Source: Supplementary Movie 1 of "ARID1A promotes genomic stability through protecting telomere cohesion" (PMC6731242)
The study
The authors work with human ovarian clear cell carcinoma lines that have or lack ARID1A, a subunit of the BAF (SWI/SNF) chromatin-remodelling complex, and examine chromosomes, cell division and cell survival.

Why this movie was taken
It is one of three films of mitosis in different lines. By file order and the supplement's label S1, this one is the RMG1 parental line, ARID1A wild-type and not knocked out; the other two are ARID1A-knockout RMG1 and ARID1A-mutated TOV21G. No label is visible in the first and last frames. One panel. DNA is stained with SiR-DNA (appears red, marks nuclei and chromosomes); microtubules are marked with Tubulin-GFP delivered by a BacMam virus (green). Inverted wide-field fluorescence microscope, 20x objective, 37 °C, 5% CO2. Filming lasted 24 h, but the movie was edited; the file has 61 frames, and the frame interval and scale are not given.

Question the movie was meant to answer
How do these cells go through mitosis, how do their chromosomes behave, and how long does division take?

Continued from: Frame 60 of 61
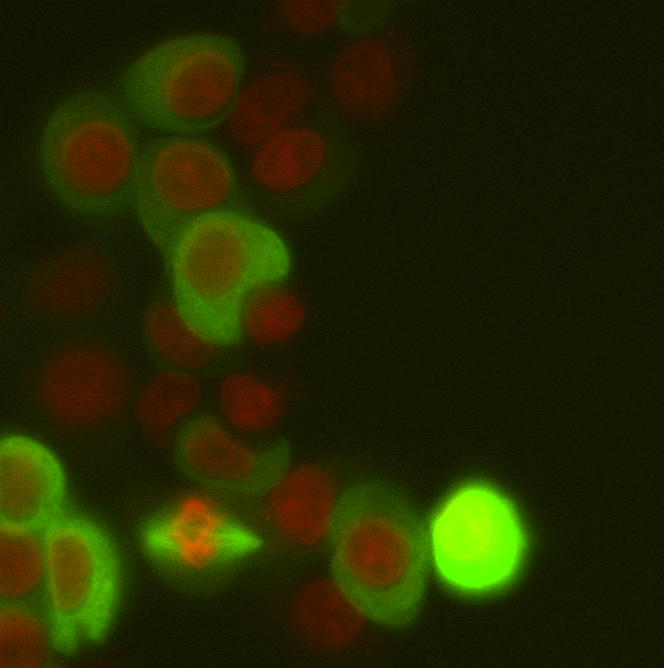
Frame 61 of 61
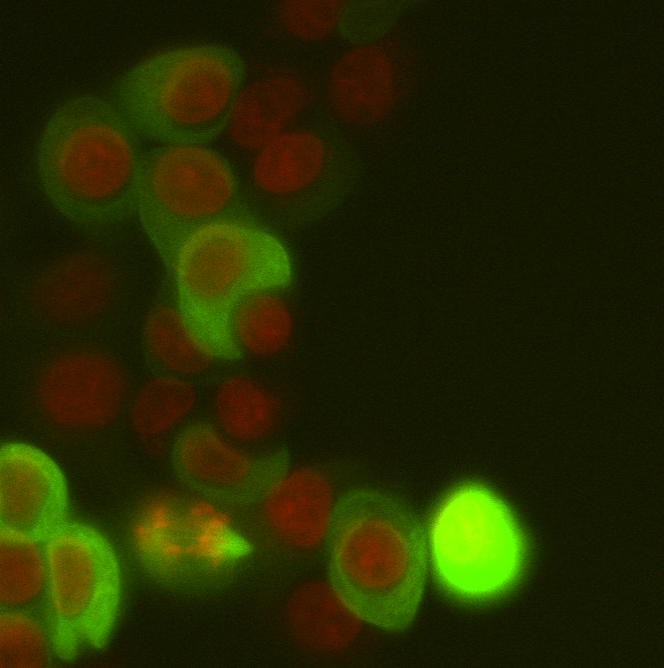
The large lower cell enters anaphase, but its chromosomes do not separate cleanly. Within one frame the SiR-DNA ring is replaced by two ragged sets on opposite sides of the spindle, with thin Tubulin-GFP fibres, probably midzone microtubules, between them. The checkpoint has therefore probably been satisfied and cohesin cleaved, which makes the ring more likely to have been the start of separation than a tilted plate. Small DNA clumps remain between the sets along one edge. They could be lagging chromosomes, perhaps from merotelic attachments, which the checkpoint does not reliably detect, or slower trailing arms; the film ends before they resolve, and one half-spindle is blurred.

Measured from loss of the nuclear outline, this cell took about 24–25 frames to reach anaphase (frame 36 to 60–61), whereas the upper cell took about 13 (31 to 44). Without the frame interval neither gives minutes, but if the spacing is even, the lower cell's mitosis was nearly twice as long.

The upper cell's daughter nuclei stay smooth and separate. The very bright cell remains rounded around an intact, uncondensed nucleus, so it did not divide during the film.

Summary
Human cells divide by condensing their chromatin, building a bipolar spindle and holding anaphase until kinetochores are attached. Here, probable ARID1A wild-type RMG1 cells stayed in interphase until about frame 25, reshaping and migrating. By frame 33 two cells were entering mitosis. The upper one, without detectable Tubulin-GFP, lost its nuclear outline at 31, formed a plate by 36–40 and entered anaphase at 44. A cleavage furrow, outlined by faint cytoplasmic SiR-DNA, appeared at 45 and was deep by 46; telophase followed by 51–55 and two smooth daughter nuclei by 60–61.

The large lower cell was probably in prophase at 33 and lost its nuclear outline at 36. It assembled its spindle beside its chromosomes by 41, gathered them into a band by 46 and came close to metaphase at 48–51. The plate loosened and tightened while the spindle turned, which fits incomplete alignment and an active checkpoint, although tilt contributes. At 61 the chromosomes parted into two ragged sets, most likely anaphase, though scattering of chromosomes from the plate is not excluded. A very bright cell retracted and rounded from about 43 but kept an intact, uncondensed nucleus to the end, so it did not enter mitosis.

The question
The movie answers this partly. Both mitotic cells pass through condensation and alignment, and one clearly divides. The upper cell separates two compact chromosome sets without a visible bridge or lagging chromosome (frames 44–47), cleaves (45–47) and re-forms two nuclei (55–61), although its spindle is unseen and final abscission cannot be judged. The lower cell shows a bipolar spindle (41–61), prolonged alignment and small DNA clumps between its sets at 61, whose fate is not filmed. Loss of the nuclear outline to anaphase took about 13 frames in the upper cell and about 24–25 in the lower. Minutes cannot be given, because the interval is unknown and the film was edited.

In the companion films, identified by file order, the ARID1A-knockout cell has several DNA threads stretched between its anaphase sets, and the ARID1A-mutant TOV21G cell has trailing DNA in anaphase. The upper cell here shows neither, but the lower cell's clumps mean clean segregation cannot be claimed for every wild-type division. One or two cells per line cannot establish ARID1A's effect.

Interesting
First, the slow cell began with the largest clearly visible nucleus. It may carry extra chromosomes, which would take longer to align and raise the risk of lagging. Confidence is low, since a flat or G2 nucleus also looks large, and Tubulin-GFP expression could itself delay mitosis. Chromosome counts, and mitotic timing against DNA content and GFP level, would test this.

Second, this cell's spindle turned through roughly a right angle between frames 46 and 61, always in the same direction, and most of the turn was over by 51. The rotation is clear; its cause is not. It may reflect cortical dynein pulling the spindle toward a stable orientation, or weak cortical anchoring. Confocal imaging of cortical NuMA and dynein, with dynein inhibition, would separate these.

Third, the cell with the strongest Tubulin-GFP rounded and blebbed around an intact, uncondensed nucleus. Detachment or stress from overexpression is plausible, at low confidence, and early death is not excluded; mitosis is unlikely. Lower exposure, a caspase reporter and a BacMam dose series would help.

